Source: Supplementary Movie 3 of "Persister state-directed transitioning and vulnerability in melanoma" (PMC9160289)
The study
The authors work on KDM5B, an enzyme that removes methyl marks from histone H3 (H3K4) and whose level varies from cell to cell in melanoma. They change its level genetically or with a chemical and test what this does to melanoma cells. The chemical, Cpd1, is a dihydropyridine picked from a screen of about 7500 compounds for modulators of KDM5B expression.

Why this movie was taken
It is the Cpd1 condition of a live-imaging set; the two companion movies show the solvent (DMSO) and Neg4, a structurally similar control compound. Human melanoma cells of the line WM3734 (BRAF V600E) in a culture dish are treated with 10 µM Cpd1. Single panel, grey transmitted light that looks like phase contrast, with no fluorescent marker; 10x magnification. The recording is described as lasting 5 days, with images taken every 5 min; the file has only 124 frames, so its frames are probably about 1 h apart (inferred). No clock or scale bar is visible.

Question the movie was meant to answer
How do individual melanoma cells behave, grow and divide over several days in Cpd1?

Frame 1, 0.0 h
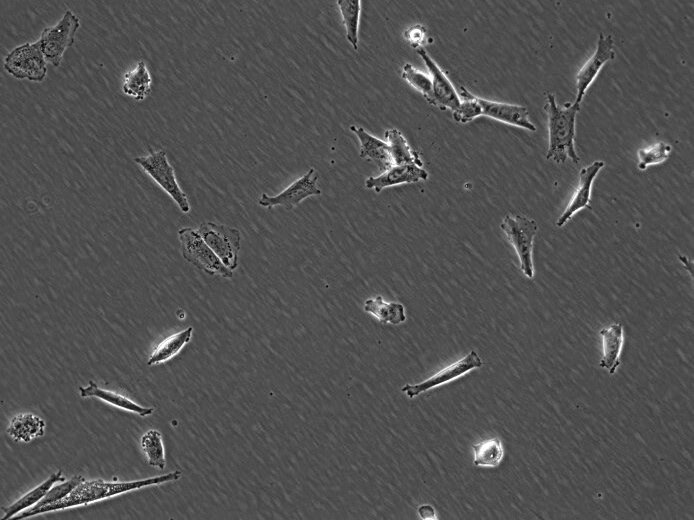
These are WM3734 human melanoma cells, whose BRAF V600E mutation keeps the MAPK pathway switched on and normally drives them repeatedly through the cell cycle. Each cell adheres to the dish, pushes out actin-rich protrusions to crawl, then rounds up to divide. KDM5B tunes gene activity by removing H3K4 methyl marks. In other melanoma work, cells with high KDM5B cycle slowly and tolerate drugs, and cells can move between high and low states. Cpd1 shifts KDM5B expression, so the experiment asks whether individual cells then change how often they divide, how they move and what shape they take. KDM5B itself is not visible here, so any link to it must be inferred from behaviour.

At the start the culture is sparse, with roughly thirty cells and ample free surface, so crowding should not yet limit growth. Most cells are attached and spread but differ widely in form: some are thin spindles, while others are polarised, with a broad ruffled front and a narrow tail, as in a crawling cell. Closely apposed pairs may be recent sisters. A few compact, refractile cells could be entering division, poorly attached or dying; one frame cannot separate these. It also cannot reveal any drug effect yet.

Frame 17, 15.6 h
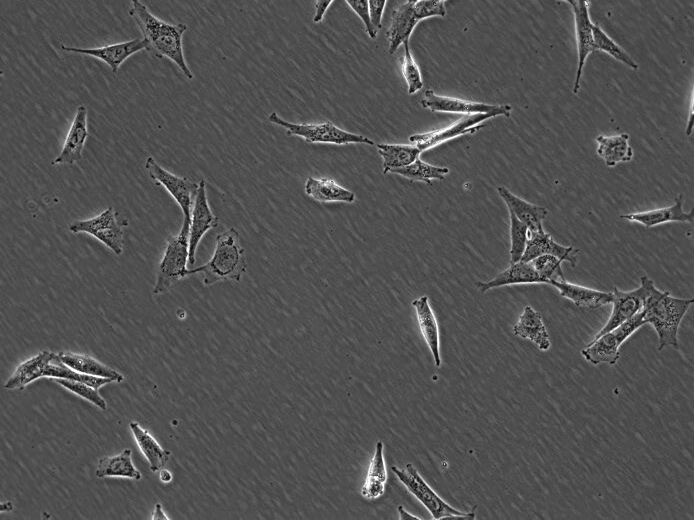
Many of these melanoma cells are still completing division, so Cpd1 has not imposed an immediate cell-cycle block. Cells round up and turn bright as they loosen their adhesions for mitosis, then reappear within about two hours as flattened, adjacent pairs, probably daughters. One of the refractile cells left ambiguous at the start gives way to such a pair within the first hour, so it was most likely dividing. The population rises from about thirty to the low-to-mid forties, although cells also cross the field edges.

Rounded cells are most frequent from 2.9 to 6.8 h and sparser afterwards, but division does not stop. A cell near the right edge is round at 12.7 h, a doublet at 13.7 h and a flat pair at 14.6 h, and one inside the right-hand group follows an hour later. Few cells are round now. The early dividers may have been already committed to mitosis, with daughters now in interphase; a slowing caused by Cpd1 is possible but unproven.

The cells also crawl and touch, assembling into loose, shifting groups. One broad, flat pair stays together without visible division until its members separate late on, showing how unequal behaviour already is.

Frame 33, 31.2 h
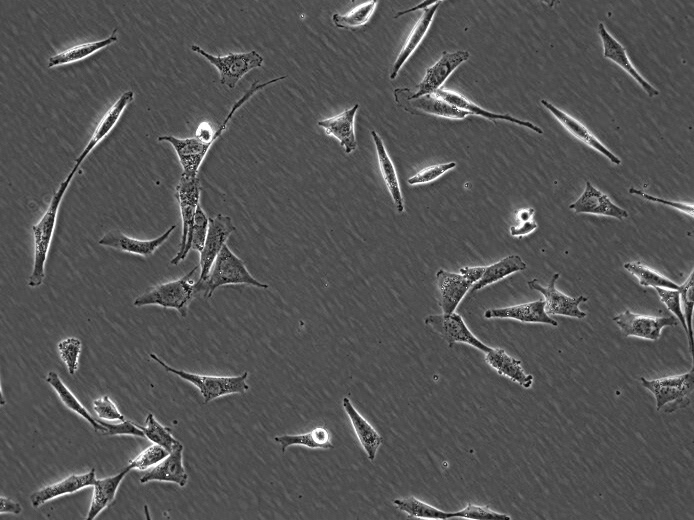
Melanoma cells keep entering mitosis more than a day into Cpd1, so the lull near 15.6 h lasted only a few hours and was no population-wide arrest. Bright rounded cells reappear from 18.5 h in several separate places. A broad cell near the upper edge retracts into a bright cluster at 20.5 h and is replaced by two linked cells at 21.5 h, which have parted by 22.4 h, probably its daughters. The count reaches about fifty, a modest rise that edge crossings make uncertain. This could include a second round of division, but lineages are not traced.

Not every mitosis is equally quick. At the edge of the right-hand group, a cell rounds by 23.4 h and looks two-lobed at 24.4 to 25.4 h. One round body remains through 28.3 h, then flattens into the group by 30.2 h. One daughter has probably respread promptly while its sister stayed round for hours, although one slow, poorly attached cell would look similar. The compact, bright doublet now above that group arises from a cell that was round an hour ago and could be dividing or dying.

Meanwhile chains of cells stretch, break and regroup, so adhesion and crawling remain active. Spindle-shaped and broad cells still coexist.

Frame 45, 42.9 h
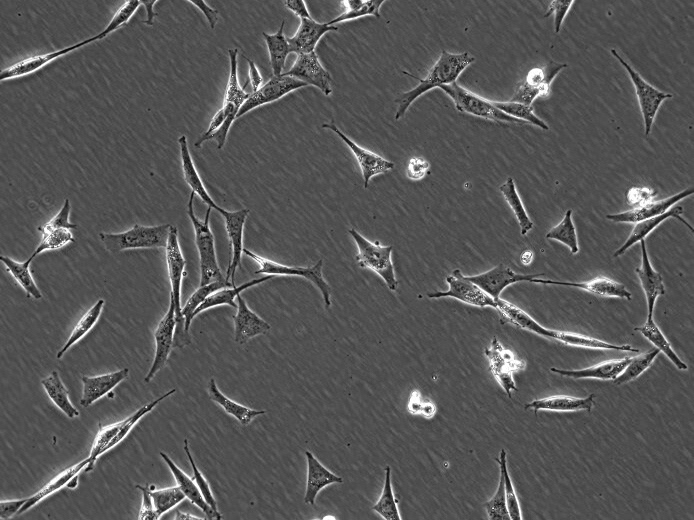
The melanoma population is still dividing nearly two days into Cpd1, with mitoses scattered among cells that follow different schedules. The ambiguous doublet from 31.2 h was probably dividing, not dying: it flattens into a single square outline by 33.2 h, then resolves into two linked cells at 37.1 h and two small, separate ones at 39.0 h. Most likely the sisters stayed pressed together before crawling apart, although a second, unseen rounding is possible.

Spindle shape does not mark exit from the cycle. The long pair at the left edge keeps its form through 39.0 h, then a bright doublet lies in its place at 41.0 h, probably from mitotic rounding. A single rounded cell at lower centre likewise becomes a doublet by 42.9 h.

The count reaches roughly sixty, so proliferation outpaces any visible loss. A small refractile body beside the right-hand group never respreads and may be a dead cell or fragment. Slower cycling in a subset remains possible, but needs lineages and controls.

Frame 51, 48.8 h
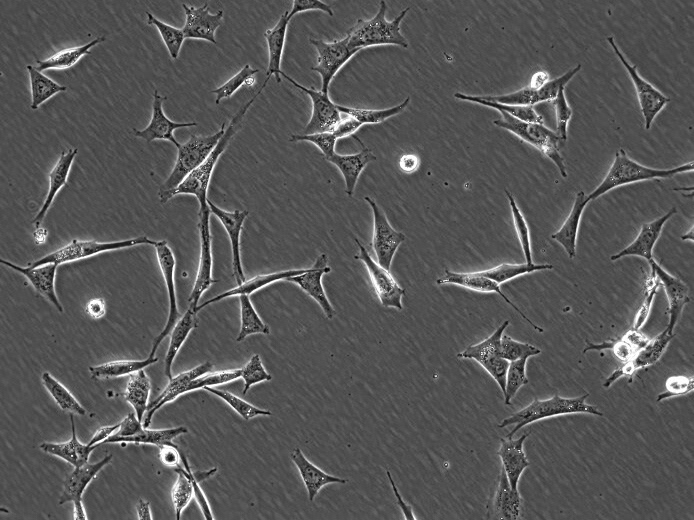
The melanoma cells are in a busy phase of division at two days in Cpd1, and several complete the cycle from spread cell to respread daughters. Near the upper centre, a polarised crawling cell retracts into a bright oval by 43.9 h, pinches into a dumbbell at 44.9 h, and its presumed daughters flatten into the neighbouring chain by 48.8 h. In the lower right, a rounded pair beside a flat cell respreads by about 45.9 h, leaving a compact trio. Cell rounding and cleavage thus take about an hour each, while rebuilding adhesions takes longer, so mitosis is not grossly stalled in these cells.

Entry is just as abrupt: a left-side spindle holds its shape through 47.8 h and is round an hour later, probably entering mitosis.

Some bright doublets shift between neighbours, probably because rounded cells grip weakly, so their lineages are uncertain. The granular round cell near the upper centre has not respread or cleaved in about six hours and may be dying, arrested or simply detached. The count is now roughly seventy to eighty.

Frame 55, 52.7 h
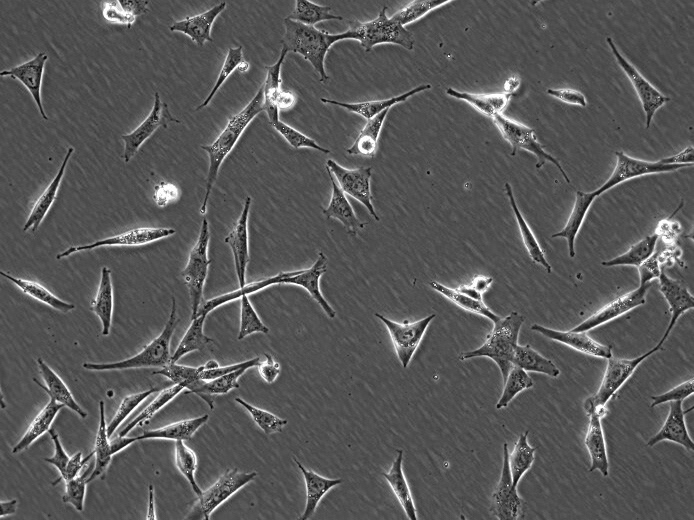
The melanoma cells keep cycling past two days in Cpd1, finishing one set of mitoses while starting another. The bright cells in the right-hand group flatten between 48.8 and 49.8 h and lie as separate spindles by 50.7 h, probably daughters rebuilding adhesions. In the crowded lower left, one rounded cell becomes a doublet within an hour. Near the centre-right trio, a spindle rounds by 51.7 h and is an irregular doublet at 52.7 h.

Not every rounding gives two daughters. The left-side spindle I took to be entering mitosis stays round through 50.7 h, then a single spindle occupies its place, so it may have only detached, failed to divide, or had a sister I cannot trace. Another left-side cell goes from smooth and round to lumpy in an hour, and new bubbly clusters appear at the right; blebbing during division or death would both fit.

A broad, flat cell also slims and joins the right-hand chain within about an hour, so crawling remains vigorous.

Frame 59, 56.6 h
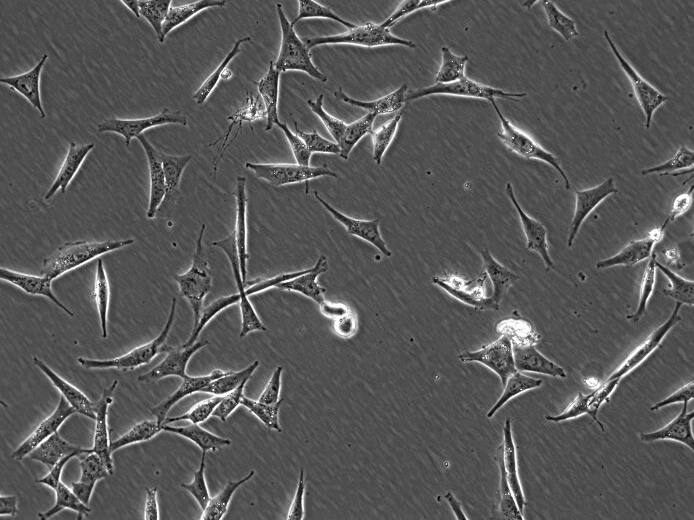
The melanoma cells are still dividing at 56.6 h, but at least one now appears to be dying. The lumpy left-side cell I could not classify at 52.7 h was evidently dividing: two flat, adjacent cells replace it within an hour, so its blebbing fits late mitosis. At the bottom edge, a spread cell rounds at 53.7 h and two spindles lie there by 56.6 h, while the flat, granular cell beneath it never changes shape.

Rounding is not always brief. A round body sitting on an upper-chain cell since 50.7 h, possibly the granular one seen earlier nearby, gives way to a second spread cell by 55.6 h, so a long-rounded cell can recover or divide late. The isolated triangular cell near the centre withdraws its corners by 53.7 h, is round at 54.6 h and becomes an uneven doublet by 56.6 h, shifting position meanwhile. It may be splitting, although blebbing could look similar.

A long upper-centre cell behaves differently. It collapses within an hour, leaving thin retraction fibres, and remains a granular, spiky remnant, so death is more likely than mitosis. The bubbly clusters at the right partly give way to a spindle, though a small granular body persists, perhaps debris. Another bright, lobed mass now sits on the nearby trio, its fate open. One such loss cannot be attributed to Cpd1.

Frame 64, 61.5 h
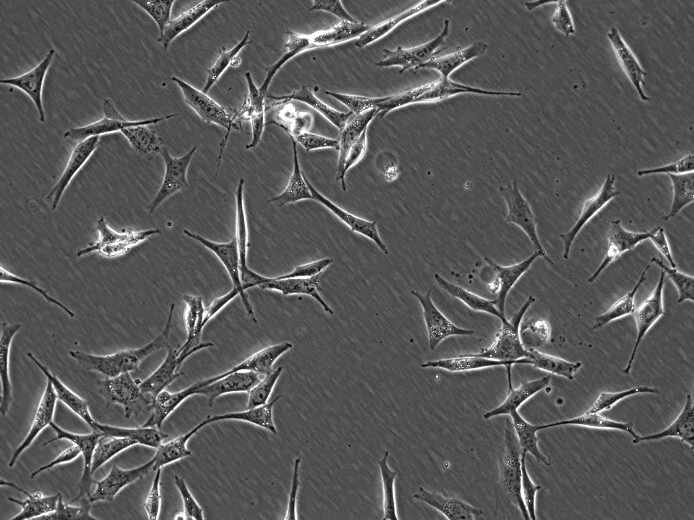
Melanoma cells now die beside neighbours that divide normally, so proliferation and loss are running in parallel in Cpd1. The clearest deaths are at centre-right: two bright bodies shrink to spiky remnants on retraction fibres by 58.5 h, and by 60.5 h pale, swollen bubbles with granular residue lie in their place. A body on the trio shrinks and swells in the same way, whereas the rounded doublet beside it flattens by 60.5 h. Shrinkage followed by ballooning suggests membrane failure, perhaps secondary necrosis after apoptosis, though no death marker confirms it.

The former triangular cell, now on the central chain, is less clear. It is a single, unusually large round body at 57.6 to 58.5 h, splits into three or four bright lobes by 59.5 h and leaves the chain as a clump by 60.5 h; a similar lobed cluster sits in the upper-centre group at 61.5 h. This could be blebbing before death or an abnormal, multi-lobed cleavage by a loosely attached cell.

Meanwhile, an upper-right chain cell rounds by 57.6 h, is a doublet at 58.5 h and has respread at 59.5 h. A lower-left cell follows at 58.5 to 60.5 h. Successful mitosis therefore stays quick, and the deaths cannot be attributed to Cpd1 from this field alone.

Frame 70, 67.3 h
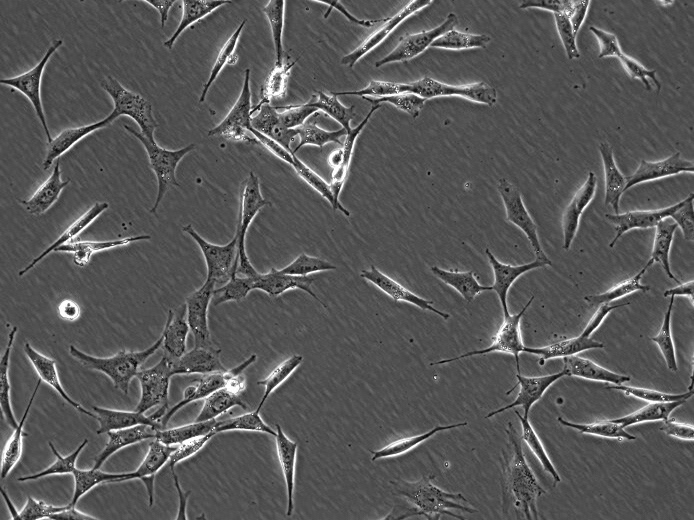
The melanoma cells go through another burst of division nearly three days into Cpd1. The isolated upper-right spindle gives the clearest case: it flattens into a star by 62.4 h, rounds by 64.4 h, becomes a doublet by 65.4 h and lies as two linked, respreading cells at 67.3 h, so a cell without neighbours still cycles competently. Near the right edge, other bright doublets flatten between 63.4 and 65.4 h. The lobed upper-centre cluster gives way to several flat cells by 65.4 h, probably daughters; if it is the large cell that left the central chain, that cell split more than two ways and survived.

Not all roundings succeed visibly. A right-side spindle rounds at 64.4 h, yet a single spindle occupies its place at 67.3 h. Below the upper chain, paired rounded bodies stay bright for about five hours, so division there is delayed or failing. On the left, a spindle that had rounded and become two-lobed leaves a shrunken remnant on retraction fibres by 62.4 h beside a spread spindle, so sisters may have met opposite fates.

The ballooned remains at centre-right disappear, which supports death; they may have detached or been engulfed. Meanwhile, the broad, granular lower-right cell stays flat and undivided. It has lain there since at least 51.7 h, some sixteen hours, while its neighbour divided, making it a possible slow cycler.

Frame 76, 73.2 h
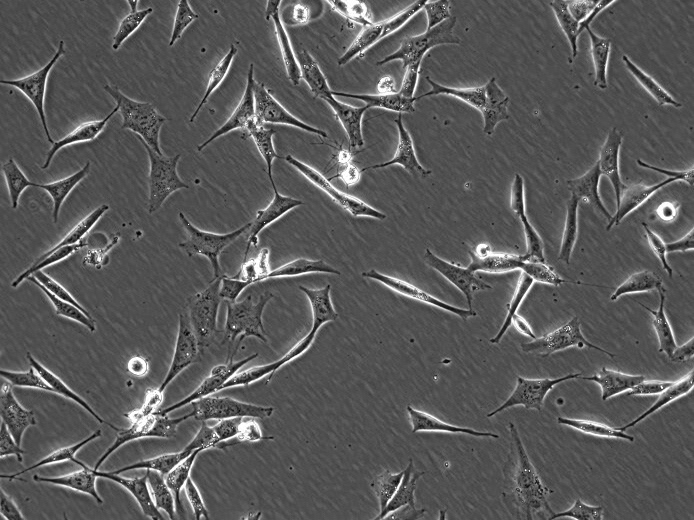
The melanoma cells sustain overlapping divisions just past three days in Cpd1. The isolated round left-side cell cleaves by 68.3 h and lies as two linked spindles by 70.2 h. An upper-left cell rounds at 68.3 h, is a doublet an hour later, and yields two spread, joined cells. A lower-left spindle passes through a bubbly cluster to an adjacent flat pair within two hours, again placing blebbing late in mitosis. Below the upper chain, the long-rounded pair at last flattens into spindles by 69.3 h, so it was delayed rather than dead.

The flat, granular cell at the bottom edge is informative: it rounds at 70.2 h and is apparently replaced by a flat pair by 73.2 h. A flattened form therefore need not mean cycle exit. Its broad lower-right counterpart stays undivided, so it remains only a candidate slow cycler.

Death continues alongside. The shrunken left-side remnant, which has clung to its neighbours since 62.4 h, swells into pale bubbles and residue between 72.2 and 73.2 h while those spindles stay intact, fitting late membrane failure in an already dying cell. Below the upper chain, a spindle in the recovered group turns bright and lumpy at 72.2 h, and two shrunken bodies now sit on retraction fibres; death or a troubled division remains possible.

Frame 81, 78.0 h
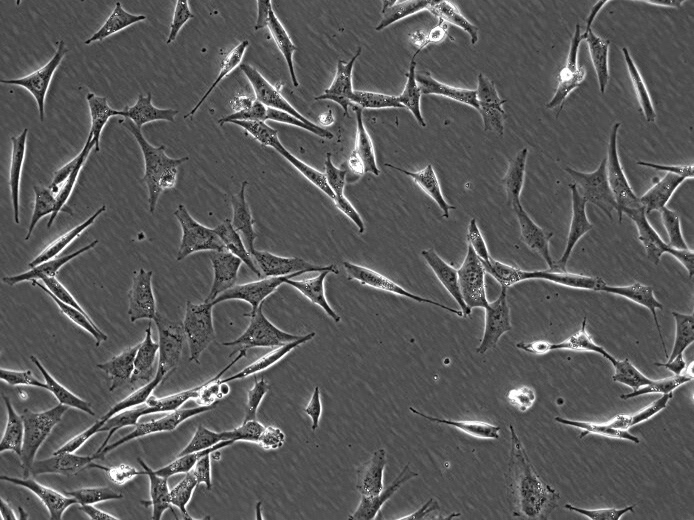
The melanoma cells still divide quickly after three days in Cpd1. In the upper left, a broad cell that is flat at 75.1 h rounds by 76.1 h and is replaced by two spread, linked cells at 77.1 h, so rounding, cleavage and readhesion together can take under two hours. The isolated round cell in the lower left elongates into a doublet by 74.1 h and flattens into a probable daughter pair by 75.1 h.

The isolated star-shaped cell in the lower right is less clear. It rounds with a bleb at 77.1 h and is lobed at 78.0 h, fitting either division or death. A small bright cell nearby spreads, narrows and rounds without visibly splitting, so rounding alone can reflect weakened adhesion.

The ballooned left-side remains vanish by 77.1 h, supporting death, whereas the shrunken bodies below the upper chain never respread. The broad lower-right cell remains undivided, strengthening its slow-cycler candidacy, although this form could also occur without Cpd1.

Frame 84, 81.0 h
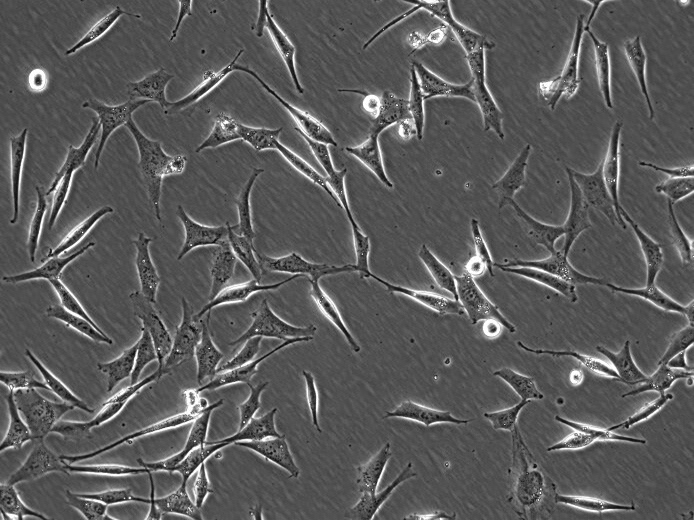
The melanoma cells enter another wave of rounding past 80 h in Cpd1, while earlier mitoses resolve. The lobed lower-right cell I could not classify at 78.0 h was evidently dividing: it flattens and elongates by 79.0 h and is replaced by two spread, linked cells at 80.0 h. The bubbly cell in the lower-left chain also flattens within an hour, so its blebbing more likely accompanied late mitosis than death.

At the centre-right trio, a spindle that has apparently crawled in from open dish and the cell below the trio are both spread at 80.0 h but round at 81.0 h, probably entering mitosis.

The isolated upper-left cell is less settled. It rounds by 79.0 h and is a clear dumbbell at 80.0 h, yet appears as one round body at 81.0 h. Its daughters may be stacked, or cleavage may have regressed; regression could leave a binucleate cell.

The broad lower-right cell remains flat and undivided. These quick divisions beside it underline cell-to-cell differences, but KDM5B involvement is unproven.

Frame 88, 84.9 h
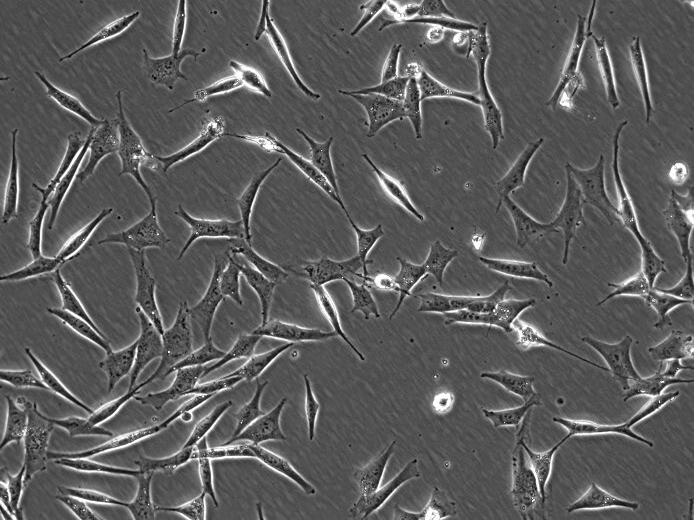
The melanoma cells resolve the rounding wave quickly, so mitosis remains efficient in many of them at 85 h in Cpd1. Beside the central chain, a cell rounds by 82.0 h, is a doublet at 82.9 h and has respread by 84.9 h. Both round cells at the centre-right trio also seem to have divided: the lower becomes a doublet and then an elongated pair by 83.9 h, while two linked, flat cells probably descend from the upper. The isolated upper-left cell leaves only one visible spindle; a sister may have crossed the field edge, so failed cleavage is unproven.

Two other collapses look different. A central chain cell retracts by 82.9 h onto long fibres and remains an undivided bright oval, and an upper-left chain cell stays granular and spiky from 82.0 h. Death or delayed mitosis fits the first, death better the second. The isolated lower-centre spindle is newly round.

The broad lower-right cell narrows as a neighbour crawls against it, but never rounds.

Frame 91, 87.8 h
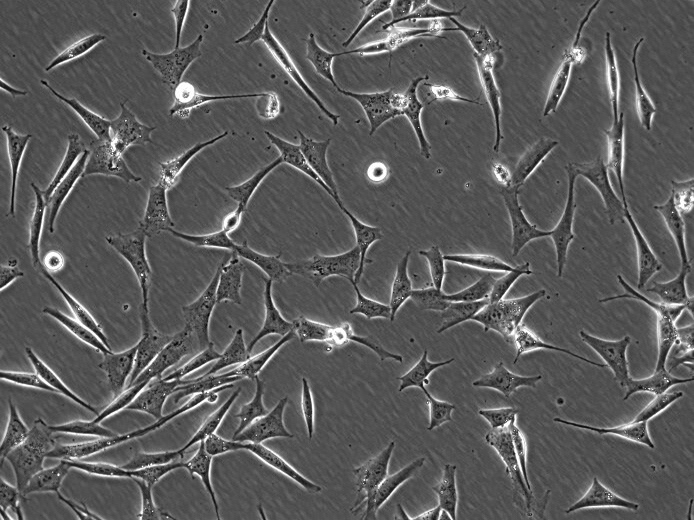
The melanoma cells still divide efficiently near 88 h in Cpd1. The isolated lower-centre cell, round at 84.9 h, is replaced by two linked cells an hour later, which spread and part to a thin connection by 87.8 h. Left of the central chain, a broad cell contracts at 85.9 h and is a dumbbell at 86.8 h. One presumed daughter has since flattened while the other remains compact, so even sisters can rebuild adhesions at different rates.

The central bright oval I left open was most likely dying: it balloons at 85.9 h and has left the chain by 86.8 h. The spiky upper-left chain remnant also disappears by 87.8 h, supporting death; a ballooned body now on a nearby spindle may be its detached remains.

The central spindle and a left-side spindle round within the last hour, probably entering mitosis. An upper-left cell stays round from 85.9 h without visible cleavage, possibly delayed. The broad lower-right cell, overlapped by its neighbour, shows no clear division.

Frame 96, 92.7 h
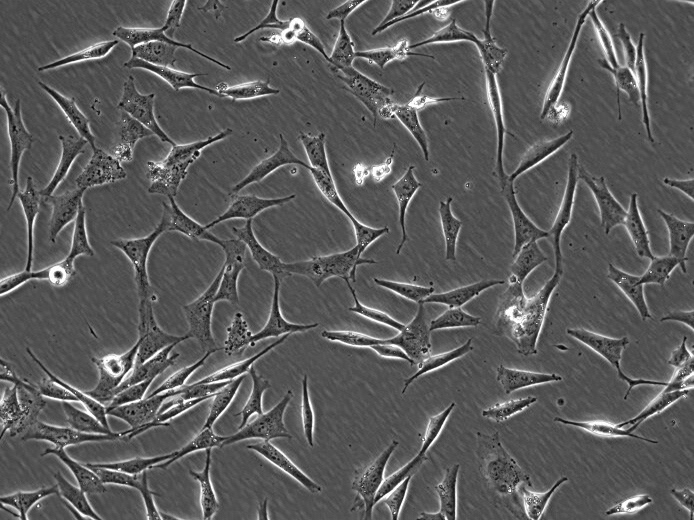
The melanoma cells still divide at 93 h in Cpd1, but one of the mitoses I expected has apparently failed. The central round cell forms two round bodies by 88.8 h, yet they turn spiky and granular and never respread, so death during or just after cleavage is likely.

Other divisions stay quick. An upper-right cell is round at 90.7 h, a doublet at 91.7 h and replaced by spread cells at 92.7 h. The left-side round cell elongates and gives way to flat cells by 90.7 h. The upper-left cell I thought delayed disappears from view as a round body by 89.8 h, and its group gains a spread cell, so it probably divided late.

Two linked cells leave the centre-right group and part in open dish, showing active crawling. The bubbly mass now on that group's right side could be death or blebbing. The broad lower-right cell, freed of its overlapping neighbour, is still flat, granular and undivided after at least 41 h, fitting slow cycling or arrest.

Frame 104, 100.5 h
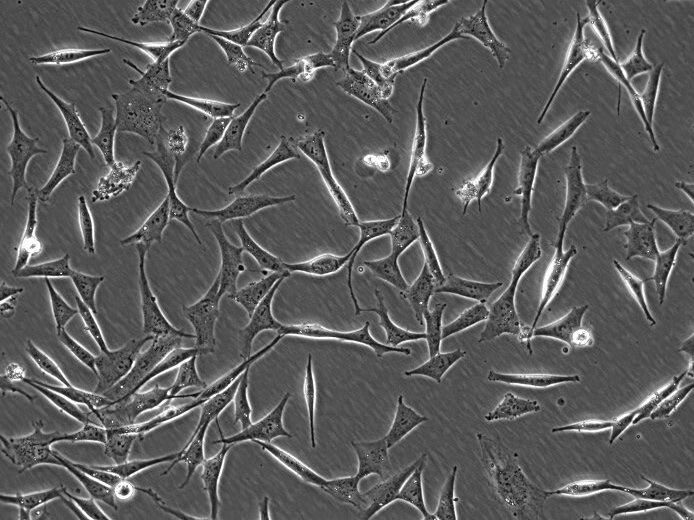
The melanoma cells still complete mitosis quickly past 100 h in Cpd1, even as dead material accumulates among them. The broad bottom-edge cell is flat at 95.6 h, a bright doublet at 96.6 h and apparently two flat cells by 99.5 h. A centre-right group member is a lumpy, rounded body at 95.6 h, and flat cells, probably its daughters, occupy that place by 97.6 h. New round cells in the lower left and beside the right-hand chain may be entering division.

The failed central pair blebs at 93.7 to 94.6 h, swells pale bubbles by 95.6 h and never recovers, strengthening the case for death. The bubbly mass beside the centre-right group shrinks to a small residue, but its origin stays uncertain.

Two crawling cells now carry bright granular bodies as they move through open dish, possibly attached or engulfed debris, although damage within the carriers could also fit. A small cell above the broad lower-right one grows a fringe of dark beads, loses it by 96.6 h and is beaded again by 99.5 h, so this blebbing or vacuolation is reversible. A heavily granular left-side cell has become isolated and may be failing. The broad lower-right cell remains undivided after at least 49 h, while neighbours keep dividing.

